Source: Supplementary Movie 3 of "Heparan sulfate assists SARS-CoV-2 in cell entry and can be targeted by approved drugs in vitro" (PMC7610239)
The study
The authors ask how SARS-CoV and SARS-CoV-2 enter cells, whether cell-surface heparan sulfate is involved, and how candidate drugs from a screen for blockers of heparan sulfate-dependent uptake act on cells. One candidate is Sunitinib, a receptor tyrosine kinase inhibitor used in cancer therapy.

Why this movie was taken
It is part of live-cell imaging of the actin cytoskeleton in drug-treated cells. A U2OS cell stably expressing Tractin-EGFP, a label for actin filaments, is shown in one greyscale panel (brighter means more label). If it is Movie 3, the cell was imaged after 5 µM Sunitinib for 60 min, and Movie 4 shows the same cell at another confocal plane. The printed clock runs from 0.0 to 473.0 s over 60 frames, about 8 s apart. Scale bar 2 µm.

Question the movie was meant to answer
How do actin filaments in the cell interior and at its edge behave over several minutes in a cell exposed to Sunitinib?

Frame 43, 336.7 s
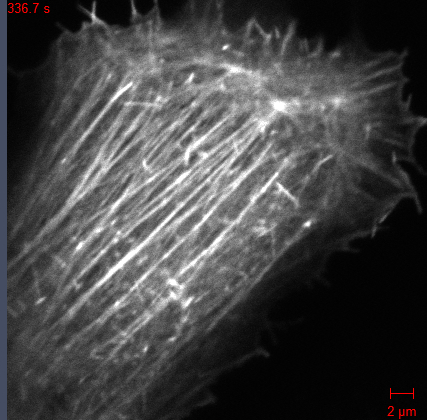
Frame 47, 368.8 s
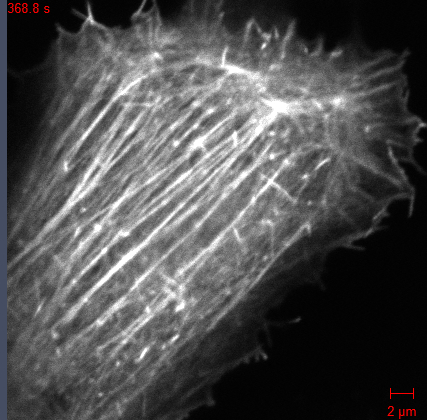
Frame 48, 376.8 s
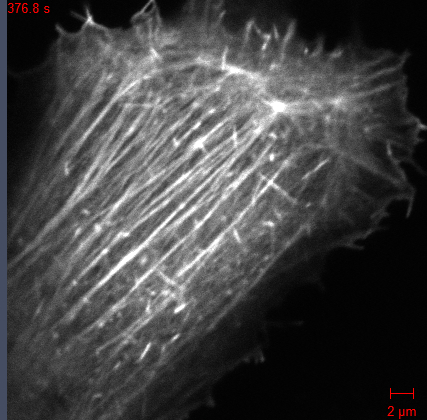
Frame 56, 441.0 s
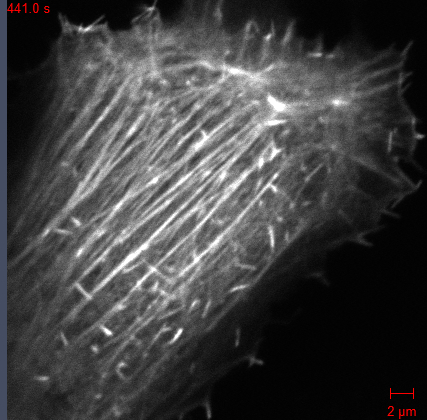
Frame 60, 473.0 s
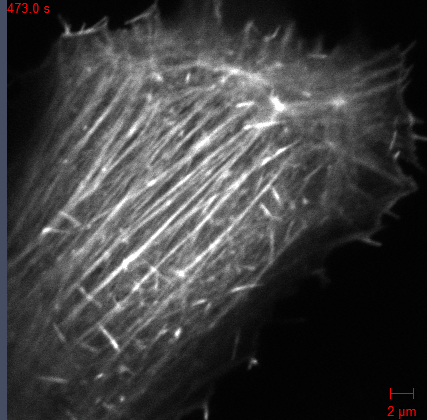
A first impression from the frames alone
A crosswise chain of actin dots may be built into the end of a stress fibre. Spots appear below the focus from about 377 s and by 417-425 s form a steep, beaded chain that does not follow the fibres. By 441 s the pieces lean toward the fibre direction, and by 457-473 s a bright beaded segment lies parallel to the array and continuous with a fibre end. The notes mention only a forked end straightening. Inference: short bundles may be captured, rotated and joined into the durable array, linking the two actin systems. In other migrating cells filopodial bundles can be folded back into contractile bundles. A focal change revealing an existing fibre end is the alternative.

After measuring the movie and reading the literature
Mobile actin rods briefly line up with fibre
In one Sunitinib-treated cell, short bright actin pieces appeared beside the end of a stress fibre and came to lie along it, but this was filmed for only 16-24 seconds, and a similar line-up earlier at the same spot mostly faded within about two minutes, so it has not been shown that they become part of the fibre.

First, what is missing. To say rods are built into a stress fibre one needs survival after alignment, a contractile marker, and turning toward fibres above chance. The first cannot be run for this event because the movie ends 16-24 s after alignment. The second was not imaged. The third was run and showed no bias.

The observation itself holds, for one event in one cell. Bead A appears at frame 46, slightly earlier than stated, and lengthens into an upright rod. A second bead moves down to meet it, giving a 2.1 µm chain at 87° in frame 53, where the fibres run at 44°; a third bead stands lower left. The upper pieces pass through 64° to about 30°, the lower reaches 49° at frame 59, and at frame 60 they form one 3.1 µm line touching the fibre end. Drift is small and neighbouring fibres do not jump. With 8 s frames and two arms coexisting in frames 55-56, rotation cannot be separated from regrowth.

An earlier event at the same fibre end is the nearest thing to a durability test. In frames 9-15 an upright beaded strand split; the upper piece then lay along the fibre end by frames 19-22, reached from a flatter angle, while the lower bead aligned but slid away elsewhere. Ridge contrast rose from 34 to 109 and fell to 48 by frame 31, lingering at 50-60 until frame 36 before dropping to 26-39. So that line-up was mostly temporary, though a small part may have lasted about two minutes.

Across the movie 25 rods turned toward the fibres by more than 15° and 24 turned away; near fibre ends 10 and 7. Half of the 101 rods turn by more than 20°, so chance line-ups are expected. Speaking against this reading, full crossings were 11 toward and 4 away (p=0.12), and 4 of 6 tracks at this site ended closer to the fibres, but the site was picked after the fact.

Rods are far rarer in the cell's other plane and in the untreated cell, in keeping with the short disoriented segments the paper describes. The paper does not report alignment or joining. Lateral filopodia merging into contractile arcs are already published, as are stress fibres forming from U2OS cortex, with failed attempts.

I conclude that mobile rods transiently lay along one fibre end (about 65%). That the drug caused them, and that the meeting was chance, are inferences. Genuine capture is about 12%, and untested.

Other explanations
Capture, rotation and joining into the fibre end (about 12%). For: change of angle through intermediates, 4 of 6 tracks at this site ending closer to the fibres. Against: no end-specific bias in 38 rods near fibre ends; the earlier segment mostly faded; no marker; last state filmed 16-24 s.
Regrowth along a new line while the upright arm depolymerises (about 14%). For: two arms coexist in frames 55-56, the new line extends outward (kymograph), B's angle jumps within one interval. Against: frames 54-57 give intermediate angles; signal is not lost.
Focal change, or bundles on another membrane overlying the fibre in projection (about 9%). For: single plane, mild rise in sharpness at frames 54-56. Against: neighbouring fibres do not jump; the final line had contrast 11-28 in frames 44-53 and 94-102 in frames 57-60. Movie 4 shows a steady bright fibre in the same box coordinates at a steeper angle, but is not time-matched or registered. Overlay without joining remains open.
Noise, drift or spliced frames: rejected.

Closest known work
Nearest opened: PMC2910478 (passages read): lateral filopodia in moving cells acquire myosin II, merge and become actin arcs. Same: separate bundles sweep, merge and join a contractile system. Differs: leading-edge filopodia, minutes, myosin II imaged. It cites Nemethova et al. 2008 (J Cell Biol), filopodia contributing to contractile bundles in the lamella; that paper was not opened and not found by search.
PMC7877910 (passages read): in U2OS cells myosin II pulses reorganise cortical meshwork into cortical stress fibres; some pulses are unproductive and the bundles collapse back. Same: cell type, cortex-to-fibre route. Differs: no pre-existing rods joining a fibre end, no drug.
PMC8394122 (passages read): microspike cells become stress-fibre cells over about a day; population level.
PMC4714978 (abstract only): arcs fuse laterally into ventral stress fibres.
Source paper PMC7610239 (passages read): rods reported, alignment not.
Left as new: only the description of one interior line-up at one fibre end, plus one partly similar earlier event.

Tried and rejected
Drift, splice and focus checks did not explain the event. The whole-movie test found no bias: toward:away 13:14, 11:10 and 11:4 at three thresholds. It can see such cases: in a check it scored B (37° to 7° off-fibre), the merged A/C track (33° to 15°) and the earlier lower bead (36° to 12°) as aligning. Power is low, tracks switch identity where beads touch, and counts shift slightly between runs. A test limited to fibre ends was added and was also null. My residual-image measure of the earlier event (upper piece 5.8k at f16 to 0.6k at f23) is not used for durability, because its baseline includes frames 27-34 and would hide a lasting segment; ridge contrast is used instead. The earlier event is not an exact copy: the upper piece approached from a flatter angle (14° at f16 to 42° at f22), and the lower bead aligned (62° to 34°) but slid to the lower left, not into the same fibre end. Movie 4 as a matched plane was rejected (different clock). No other paper on Sunitinib and live actin rods was found.

